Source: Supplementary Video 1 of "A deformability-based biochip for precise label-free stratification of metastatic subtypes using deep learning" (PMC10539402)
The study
The authors build a microfluidic chip in which suspended cells are pushed through parallel narrow constrictions, and software that detects, tracks and outlines each cell to measure how it deforms. They use human cancer cell lines (MCF7, MDA-MB-231, A549, T24); which one is in this movie is not stated.

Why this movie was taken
As a representative time-lapse of the chip running at the chosen settings: syringe-pump flow of 50 µL/min and about 500,000 cells/mL. Imaging is label-free, greyscale, single panel, with no fluorescent marker. The chip has four groups of nine microconstrictions, each 10 µm wide, 30 µm high and 60 µm long, preceded by 25 µm wide channels; the view appears to be one group, probably with the 10x objective. The camera records at 988 frames per second, but the playback rate is not stated and many frames in the file are repeats. There is no clock or scale bar, and flow direction is not labelled.

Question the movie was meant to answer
How do cells move through the microconstrictions under these flow and concentration settings?

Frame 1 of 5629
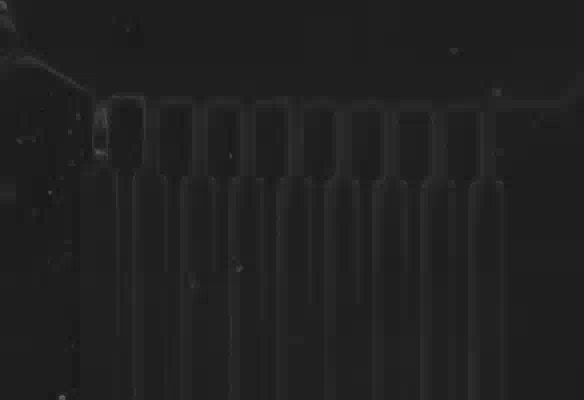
Suspended human cancer cells are about to be forced through narrow gaps that make them change shape. Nine parallel channels, each 25 µm wide, narrow into 10 µm constrictions that open into a shared chamber. Because the wide channels come first, flow probably runs from them through the gaps into that chamber.

Detached carcinoma cells of these kinds are typically round and about 12 to 20 µm across, so most must elongate to fit. The 30 µm height leaves them room, so the squeeze comes mainly from the side walls. In other work, resistance to such squeezing comes from the actin cortex, the viscous cytoplasm and, above all when the gap nears nuclear size, the lamin-supported nucleus. If flow divides evenly among all 36 gaps, an unobstructed passage should take only about a millisecond, too fast for active remodelling; the test is therefore of passive mechanics. It also asks whether cells pass singly or clog.

At the start, eight constrictions appear empty, and no clearly outlined cell is entering one. The outermost gap, beside the sloping chamber wall, holds irregular bright material at both ends, possibly a lodged cell, a clump or debris. If it is an obstruction, flow would divert to its neighbours. One still frame cannot show whether anything is moving, and the faint specks elsewhere cannot be identified as cells.

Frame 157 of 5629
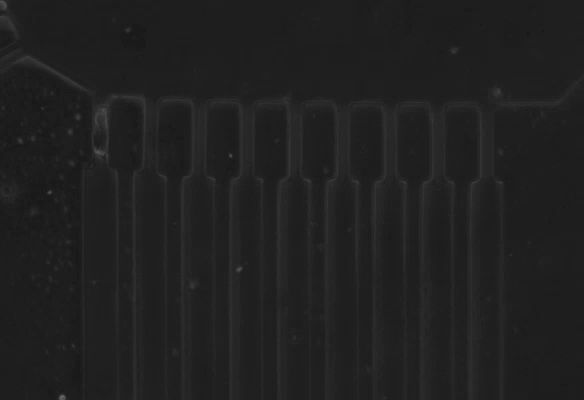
No cell is visibly squeezing through in this interval: the other eight constrictions remain clear in every view, with no outlined cell approaching them. That is not evidence of stopped flow. At 500,000 cells/mL, the nine gaps together hold on average only about 0.1 cell at any instant, and a freely passing cell clears a gap in about a millisecond. Sparse loading therefore favours single-file passage with long empty waits, and repeated frames may make the real interval very short.

The material in the outermost gap stays put and now appears as one elongated body spanning much of the constriction. This strengthens the idea of an obstruction, probably a trapped cell or clump, although debris remains possible and no nucleus or membrane can be identified. The scattered specks also hold their positions, several of them over the solid pillars, so they are most likely chip-surface debris rather than flowing cells. The sharper walls reflect video compression clearing, not a change in the system.

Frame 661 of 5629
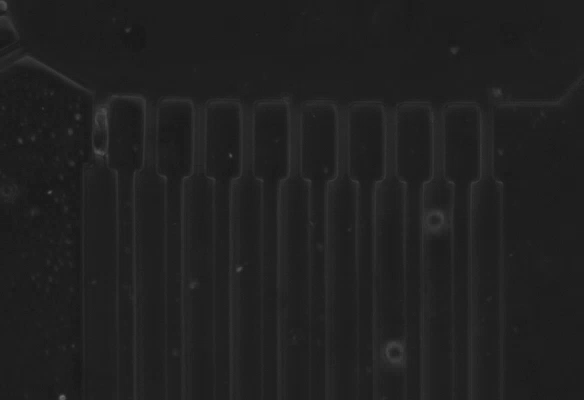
Individual cells are now reaching the constrictions, squeezing in and clearing. After a first empty spell, single cells cross the chamber. Then a round cell far back in the ninth wide channel is followed in the next view by an elongated one midway along the ninth gap. Another sits in mid-gap soon after, and a third is later caught at that gap's wide-channel end, stretched to about 20 µm with its rounded end at the mouth. The order suggests flow toward the chamber, although each step could be a different cell.

The confined cells are narrowed by the side walls, probably by passive yielding of cortex and cytoplasm, and each gap is clear by the next view. A compact body only about 10 µm across also appears at the chamber mouth of the fourth gap and goes; it may be a small cell or a fragment.

At the end two round cells sit in separate wide channels near the far side of the array. At roughly 15 to 18 µm across they fit there undeformed but must narrow to enter a 10 µm gap. The ninth lane takes most arrivals so far, and the body in the first gap has not moved.

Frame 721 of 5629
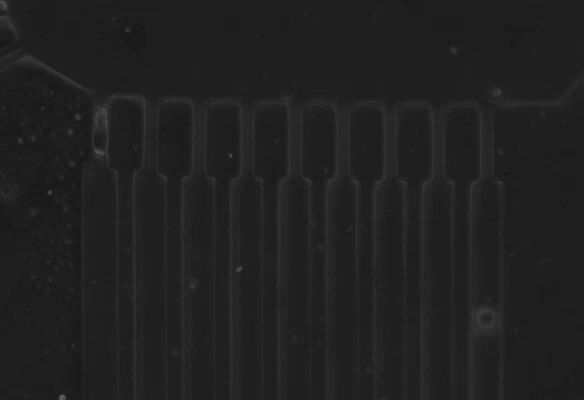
A cell is now caught deforming. At the wide-channel end of the ninth constriction, on the far side from the blocked gap, its body lies elongated between the walls, with a rounded end bulging into the channel. If flow runs toward the chamber as inferred, this is a cell entering, with its rear still outside; an exiting cell would look similar, so direction remains unproven. Its cortex and cytoplasm are probably yielding passively as pressure across the cell pushes it in; whether the nucleus is squeezed cannot be seen.

By the next view the gap is empty, so this cell did not lodge. The two earlier cells also left between views, and a smaller, blurred body appeared briefly just outside the same gap before the squeezed cell. A round, undeformed cell now occupies that channel, too late to be clearly the same one. Cells are thus passing singly, with empty waits between, while the first gap's obstruction stays put.

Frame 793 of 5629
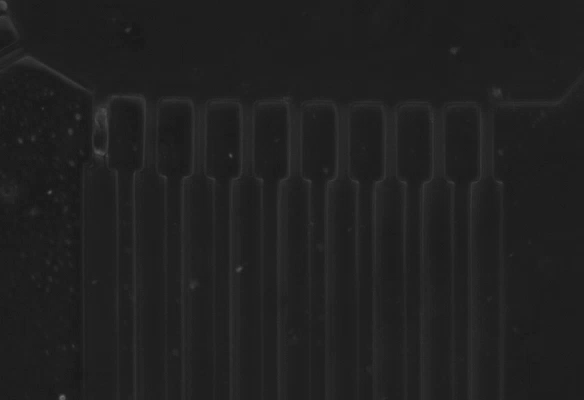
The round cell in the ninth channel has been carried away, and the array is back in an empty wait. The cell is gone by the next view, and neither it nor any deformed body is seen in the ninth gap, so it did not lodge there. Its squeeze and exit went unseen. If it was heading for the chamber, it had roughly 100 µm of channel to cover. Flow shared evenly among the 36 gaps would carry it that far in about 3 to 4 ms, then through the constriction in about another millisecond if the cell resisted little. A clean passage could therefore easily fall between views, although the direction is still inferred.

No other cell appears in the channels afterwards, as expected for a dilute suspension in which cells arrive singly and at random. The trapped body in the first gap keeps its place and shape, so the pressure across it has not visibly dislodged it.

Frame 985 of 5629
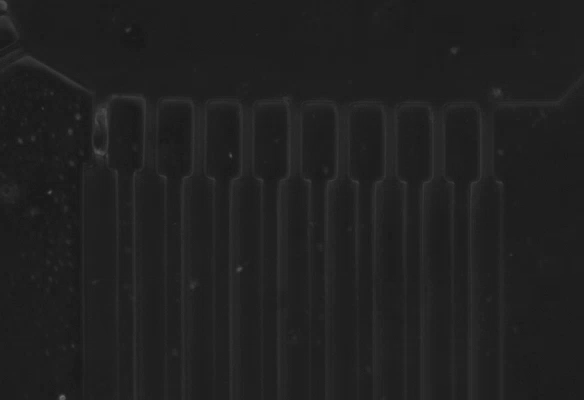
Cells are now caught in three successive squeezes, two in the seventh gap and one in the sixth, and each gap clears before the next view. First, in the seventh gap, a cell lies just inside the wide-channel end, filling the width and stretched to roughly 25 to 30 µm, with a bright rounded end at the mouth. If flow runs toward the chamber, it has just pulled its rear in. A 17 µm sphere squeezed to 10 µm could reach this length without losing volume, because it can keep its height in the 30 µm deep gap.

Several views later, with the gap empty in between, a much longer body of about 40 µm reaches that gap's chamber end. Bright bands divide it, so it is probably either one large cell or two cells in tandem; passage need not always be single.

A smeared cell of just over 20 µm then lies midway along the sixth gap, confined by both walls. The cortex and cytoplasm are probably rearranging passively; nuclear strain cannot be seen. None of them lodges, and a faint round cell passes in the ninth channel meanwhile. The first gap's body stays put.

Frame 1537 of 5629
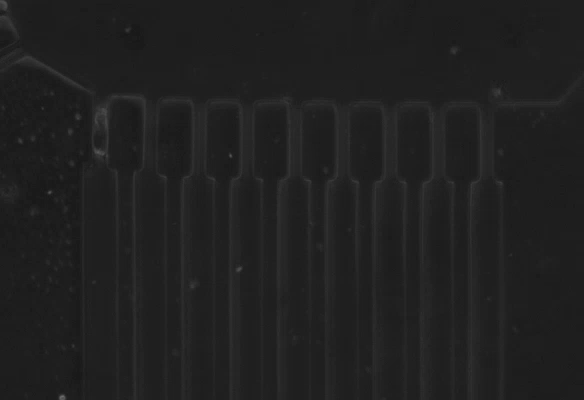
Cells keep passing through several lanes, mostly one at a time but with three in view at once on one occasion. One cell lies wholly inside the ninth gap nearer its wide-channel end, stretched to about 20 to 25 µm between the side walls, much like earlier squeezed cells. That similarity suggests similar cells yielding passively to the same geometry; the bright ends and dark middle are label-free optics, so the nucleus cannot be located.

Later a faint, smeared cell fills part of the sixth gap while a large round cell, over 20 µm across, rides in the fourth wide channel and a blurred one in the eighth. Another large round cell then waits right at the mouth of the third gap, still undeformed and nearly as wide as its channel. Such cells must narrow to less than half their width, so they should meet the strongest entry resistance.

Cells also appear in the chamber beyond the fifth, eighth and ninth gaps. Some are oval, which may be unfinished recovery or shaping by flow. Every gap they could have used clears. The first gap's body shares the bright-ended look of squeezed cells, favouring trapped cell material, but at about 40 µm it may be a large cell or small clump.

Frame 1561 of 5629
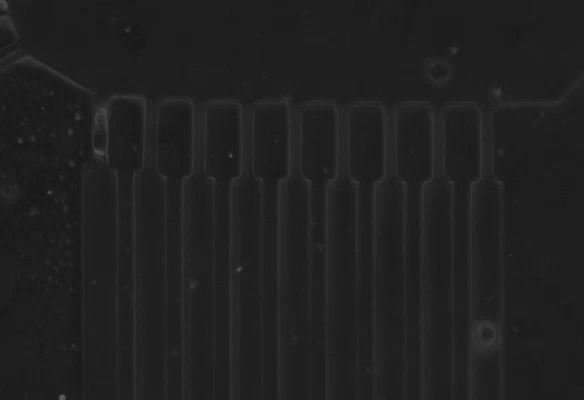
Two separate cells are now in view, and one may show recovery after a squeeze. A round cell of about 15 to 20 µm lies in the chamber, roughly 25 µm beyond the mouth of the eighth gap and in line with its axis. If flow runs toward the chamber, that gap has probably just released it. Its near-circular outline would then mean that the cortex and cytoplasm sprang back within a few milliseconds, a largely elastic response. However, its passage was not caught; with the opposite flow, it would be an unsqueezed cell approaching the gap.

The other cell is also round, carried alone in the ninth wide channel. At about 16 to 18 µm it is narrower than the channel, so it does not yet need to deform.

Both cells appeared together and then held exactly still, which probably reflects repeated frames rather than a stall. Direction thus remains unmeasured. No gap gains a lodged cell, and the body in the first gap has not moved.

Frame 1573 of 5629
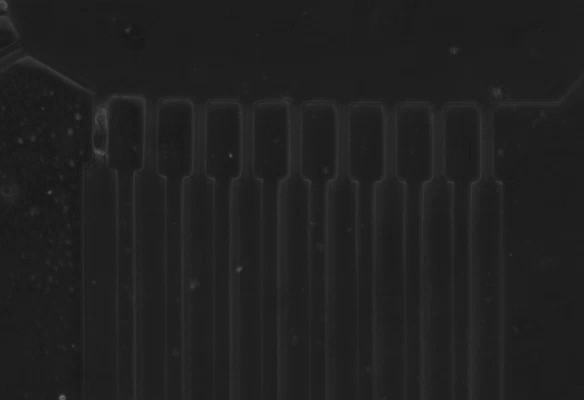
Both round cells have been carried off, and the array is back in an empty wait. They vanish together by the next view after holding perfectly still, which supports repeated frames, not a stall or cells sticking to the walls.

If flow runs toward the chamber, the cell in the ninth channel had about 120 µm to travel to its gap. At evenly shared flow, it would need roughly 4 ms to get there and about another millisecond to squeeze through. Its deformation could therefore fall entirely between distinct views. No elongated body appears in the ninth gap, so the cell did not lodge there, but its passage was not seen.

The chamber cell's disappearance does not settle whether it was a recovered cell leaving the eighth gap or an unsqueezed one approaching it. Elastic recovery therefore remains a guess. The body in the first gap stays trapped, while the other eight gaps are clear.

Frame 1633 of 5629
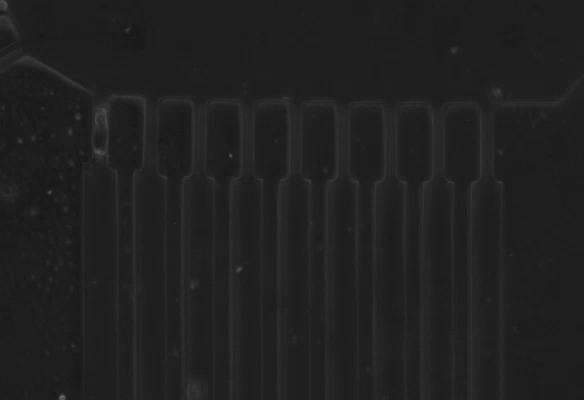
Individual cells continue to cross singly, and one now gives a shape clue to flow direction. Just beyond the ninth gap, a cell in the chamber is roughly 22 by 16 µm, with its long axis across the gap's axis. Fluid spreading from a narrow outlet slows and would flatten a soft cell this way, whereas converging flow would draw it out toward the gap. This modestly favours flow into the chamber, though a naturally oval or tumbling cell could look similar. If it was just released, its cortex and cytoplasm yielded again to flow rather than simply rounding up.

After that cell has gone, another is caught at the third constriction's wide end, its narrowed front inside and rounded rear still in the channel. It clears by the next view without lodging. A fainter, blurred round cell then appears far back in the same channel, probably a new arrival. The first gap's body remains trapped.

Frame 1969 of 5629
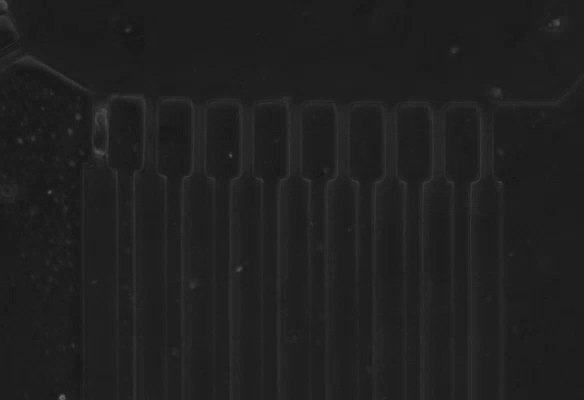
Single cells continue to arrive at scattered lanes, separated by waits, rather than the array standing empty. After the blurred cell in the third channel goes without lodging, a faint body passes at the mouth of the eighth gap. Later a round cell sits just outside the ninth gap, still undeformed and centred on the opening, the position from which the next step would be the squeeze. It is gone by the next view and the gap is clear.

A faint smear then lies in the seventh gap. Soon after, a cell appears about 20 µm beyond the chamber mouth of the eighth gap, clearly longer than wide and with its long axis along the gap. If it has just been released, its cortex and cytoplasm have not finished rounding up; converging flow in the opposite direction could give the same shape. Another round cell follows in the fifth wide channel.

At the end a compact, irregular body appears near the chamber's far edge. Its bright core is only about 10 µm across, so it may be a fragment or small clump rather than an intact cell. The first gap's body remains trapped.

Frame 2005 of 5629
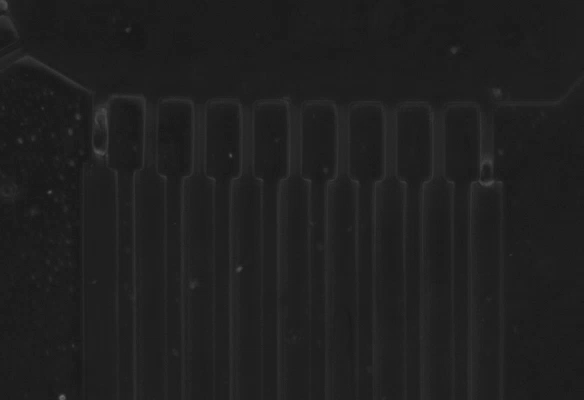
Another single cell is now squeezed into the ninth constriction, its rounded end just protruding into the wide channel. Both side walls confine it, and it is stretched to roughly 20 to 25 µm, close to the earlier squeezed cells. Passive yielding of cortex and cytoplasm remains the likely explanation; nuclear strain cannot be seen. It holds the same place and shape in the last two views, which could be repeated frames, so neither a stall nor lodging can be claimed yet.

Squeezed cells have so far been caught at the wide-channel end, in mid-gap and near the chamber, with no clear preference yet. Catches at the entrance would be expected to dominate if the first yielding of the cell were the slow step, as reported for HeLa cells entering a 7 µm channel (PMC6255798), so more cells are needed to test that here.

Before this arrival, the compact body in the chamber was swept away, confirming that it was mobile. The first gap's body remains trapped.

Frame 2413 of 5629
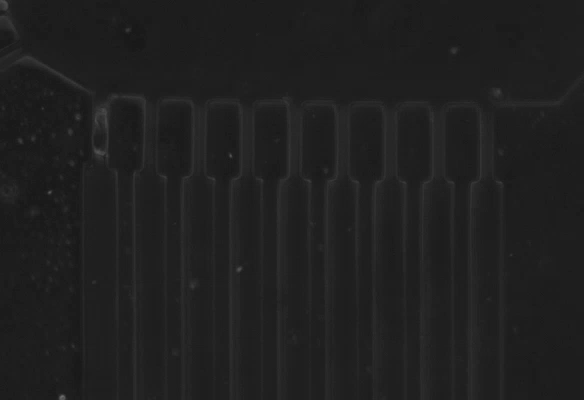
The flow direction now shows itself: cells are driven from the wide channels through the gaps into the chamber. Near the end of this stretch, in three successive views, a cell enters the far end of the fourth wide channel, a confined body then fills the entrance half of the fourth gap, and a round cell next lies about 35 µm beyond that gap's chamber mouth. One cell passing through is the simplest reading, although identity was not followed continuously. Its round outline after release suggests that the cortex and cytoplasm recover quickly.

Earlier, the cell squeezed into the ninth gap cleared without lodging. Cells then passed in the sixth wide channel and, stretched to about 35 µm, in the eighth gap. The fifth gap was briefly filled from its mouth to the chamber by smeared, frayed material, with a thin dark thread trailing ahead into the chamber. That is far too long for one squeezed cell of usual size, so it may be a clump or a cell breaking up, but it was clear by the next view.

Other cells cross the chamber, including a round one at the edge of the view. The first gap's body remains trapped.

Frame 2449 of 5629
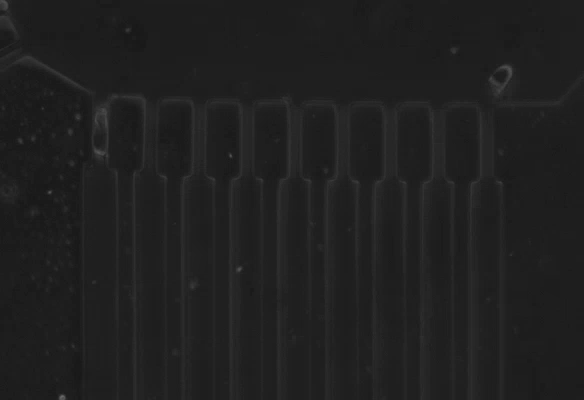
Two lanes now show cells being pushed forward through the gaps into the chamber, which strengthens the direction already suggested. In the third constriction, a body close to 50 µm long lies with its narrow front inside and its flared rear still at the mouth. It next appears about 30 µm further on at nearly the same length, its rounded front bulging into the chamber. The front widens as soon as the walls end, which suggests the cortex springs out while the rear is still squeezed. The length and beaded outline suit either one large cell or two joined end to end.

The ninth gap repeats the order. A cell is squeezed at its entrance with a round one close behind, so two cells can share a lane. In the next view an oval cell lies just beyond the exit, probably one of that pair, with its long axis oblique to the gap. A fixed speck at the exit overlaps its rear, so the apparent tapered tail says little about how far its shape has recovered. The first gap's body remains trapped.

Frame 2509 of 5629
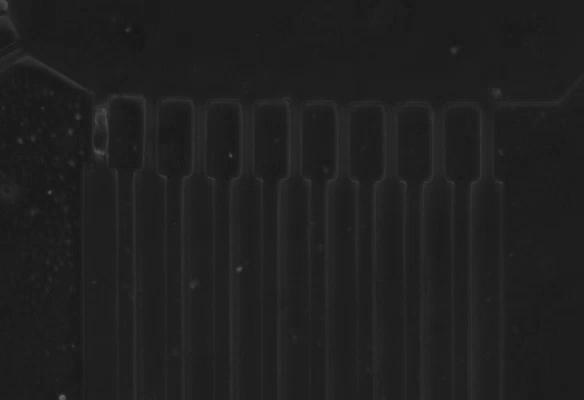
The ninth gap has delivered its cell and reopened, and after a short wait another cell starts its squeeze at the third. The oval cell beyond the ninth exit is swept off by the next view, while the speck it overlapped stays exactly where it was.

Later, a faint cell sits at the wide-channel mouth of the third constriction, its rounded rear bulging into the channel and its front apparently inside. It is gone by the next view without lodging. This is one of a growing number of cells caught at the entrance, consistent with entry being the slow step, where the cortex and cytoplasm must first yield, though the nucleus cannot be seen and its exit was missed. The first gap's body remains trapped.

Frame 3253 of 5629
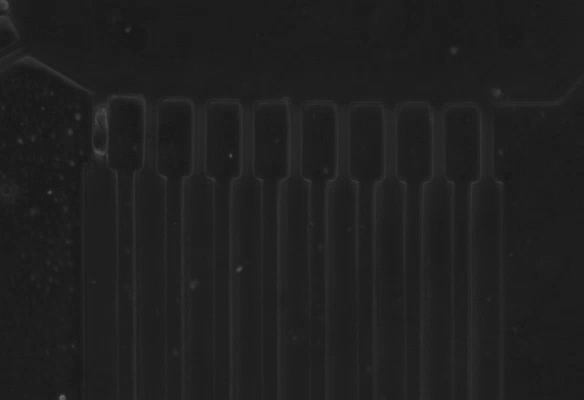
Cells keep crossing throughout this interval, and the eighth gap catches two of them on the way through. In the first, a cell about 26 µm long is squeezed at the entrance with its rounded rear still in the channel; in the next view a cell of the same length is at the exit, its front already bulging into the chamber, some 53 µm further on. The second advances only about 8 µm between two views inside the gap, stretched to about 35 µm, before a cell appears in the chamber beyond. Transit speed therefore varies several-fold between cells, plausibly with size, stiffness and wall friction.

The ninth gap also releases a cell, caught with its front in the chamber. Round or oval cells pass in wide channels and across the chamber, and one chamber body consists of two clearly joined lobes about 40 µm long. Some cells thus travel as doublets, which fits the long beaded bodies squeezed earlier.

The movie averages about a quarter of a cell in view at a time, against roughly one expected from the nominal 500,000 cells/mL, so fewer cells reach this group than planned, perhaps through settling. No gap gains a lodged cell, and the first gap's body has not moved.

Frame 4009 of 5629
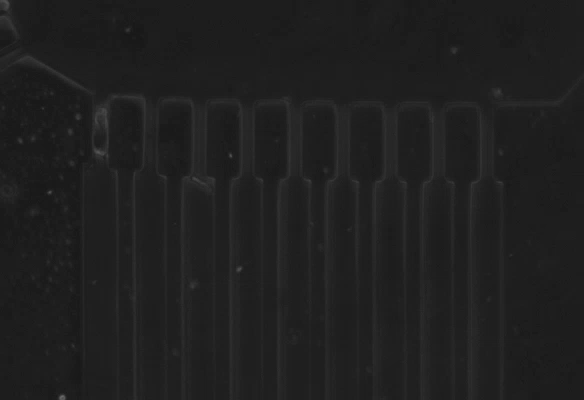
Cells go on arriving singly, and the third constriction now has something caught at its entrance. A large, smeared cell nearly fills the seventh wide channel, smeared material sits at the eighth gap's entrance, and several round or oval cells cross the chamber, two of them in the same view.

A thin, oblique strand about 16 µm long then lodges at the third gap's wide-channel mouth. It holds there while other cells come and go, so its persistence is real. It looks more like a fibre or cell remnant than an intact cell. Catching at the narrowing fits flow toward the chamber, and it could slow or trap later cells.

Meanwhile a cell leaves the ninth gap with its front already in the chamber, and another is squeezed at the eighth gap's entrance. At the sixth gap, a round body of roughly 20 µm sits at the mouth with narrow material ahead of it inside: either its own front drawn in by pressure, or a preceding cell. All three gaps then clear. The first gap's body remains trapped.

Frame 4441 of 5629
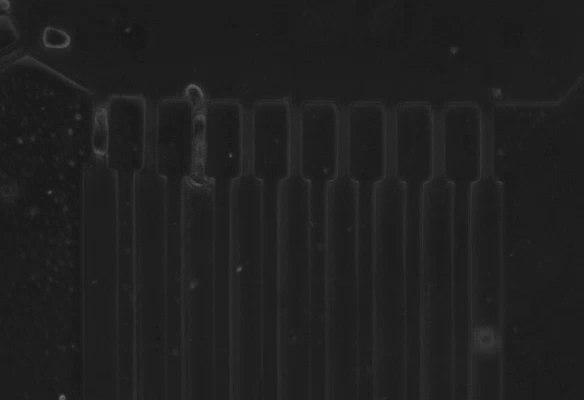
The third constriction now works through a slow train of cells or a clump at the gap where the strand caught. First a confined body fills about 45 µm of the gap with a round cell pressed up behind it at the mouth, beside the strand. In the next two views the front advances only about 12 and then 18 µm, until it bulges into the chamber and material spans nearly 80 µm, by which time the round cell has been drawn in. A single cell earlier moved over 50 µm between views, so this train is slow. Friction of several cells in one gap, the strand, or both could be responsible.

The strand alone does not seal the gap: earlier, faint material was seen just past it and, later, a round cell lay at that gap's chamber mouth. Elsewhere, a cell about 35 µm long neared the chamber in the seventh gap and cleared, and another emerged from the sixth with a rounded front.

While the train moves, a slightly angular cell, about 22 by 17 µm, crosses the chamber, perhaps incompletely recovered. Another, out of focus, is in the ninth channel. The first gap's body remains trapped.

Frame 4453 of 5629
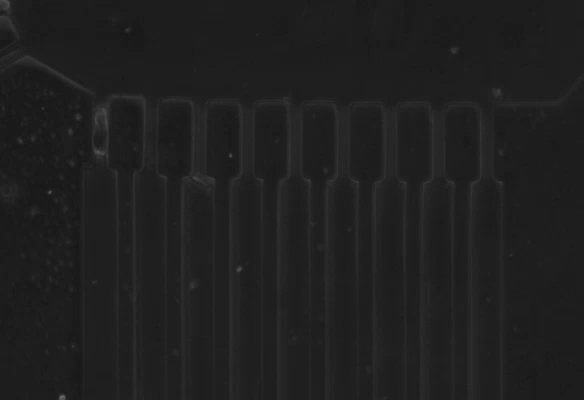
The third constriction has passed its train of cells or clump without lodging: by the next view all the deformed material has gone from the gap and its exit. Pump pressure evidently carried it into the chamber, since its front was already bulging out there, and the cortex and cytoplasm probably kept yielding passively. The advance had already quickened as the front came out, and the last stretch was faster still, as expected once fewer cell lengths rub on the walls. Any later rounding up was missed.

The strand remains caught across the gap's entrance, oblique again but very slightly changed in outline, so the train pushed past it and may have reseated it without dislodging it. The curved edge seen there while the gap was full was probably the rear of the last cell, because a round cell had been pressed against that spot. The strand therefore only partly obstructs the gap.

The angular chamber cell and the blurred cell in the ninth channel have also been carried off, with none retained in the ninth gap. Apart from the strand, only the first gap's body stays trapped.

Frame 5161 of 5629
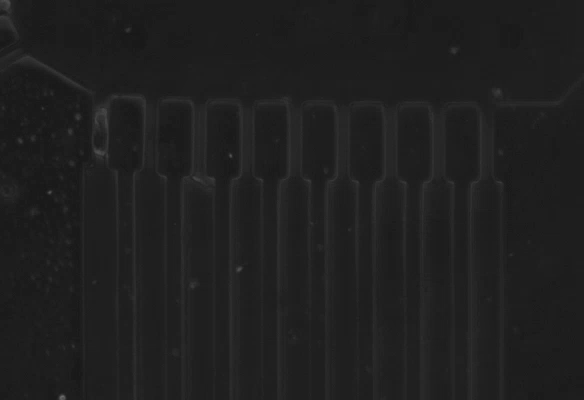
Cells again reach the array regularly, and the fifth and ninth gaps show how they yield and recover. At the fifth entrance a large cell is caught half in, its front drawn to a narrow end and its rear still round in the channel. In the next view that gap is empty and a cell is leaving the far side of the chamber close to that lane, probably the same one, which would make this a fast passage.

The ninth gap takes two more: one caught at its entrance with a rounded rear, and later one wholly inside, stretched to just over 20 µm, followed two views later by a ragged cell just beyond the exit. A second cell seen beyond that exit is oval, about 1.4 times longer than wide, so rounding up is often unfinished this soon after release, if the gap was its source.

Round cells keep appearing in the ninth wide channel. That lane has received far more cells than any other, while none has been seen in the first or second lane, so delivery is strongly uneven. The blocked first gap explains only its own lane. A bright particle under 10 µm may be debris or a shed fragment. The strand stays at the third entrance, and the first gap's body remains trapped.

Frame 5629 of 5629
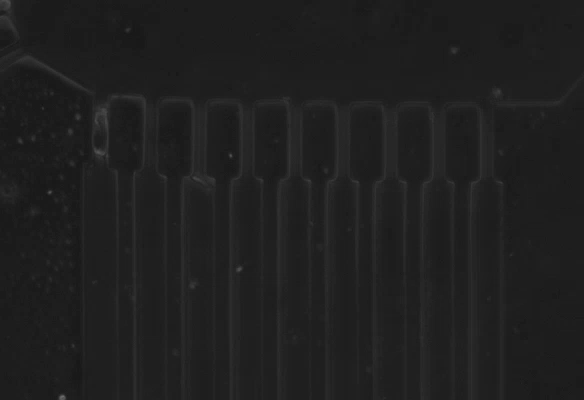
The array ends as it has run, with sparse cells that squeeze, clear and leave. A two-lobed body about 36 µm long, probably a doublet, appears in the chamber beyond the ninth gap. An irregular clump follows beyond the sixth gap, and a cell in line with the third gap lies about 23 µm past its mouth, so the strand has probably not sealed that route. Another cell about 35 µm beyond the ninth gap is slightly oval, roughly 17 by 14 µm.

The ninth gap then holds a banded body close to 40 µm long with its rear still at the mouth, either a large cell or two in tandem, while a large round cell rides in the seventh channel. Both go, and more cells follow in the ninth channel.

Across the movie, squeezed cells were caught about twice as often at the entrance as at the exit. They were also in the gaps some five times more often, relative to the wide channels, than free-flowing fluid would predict. The constriction thus holds cells back, most likely while cortex, cytoplasm and perhaps nucleus yield. No cell is seen to lodge; the strand and the first gap's body remain.

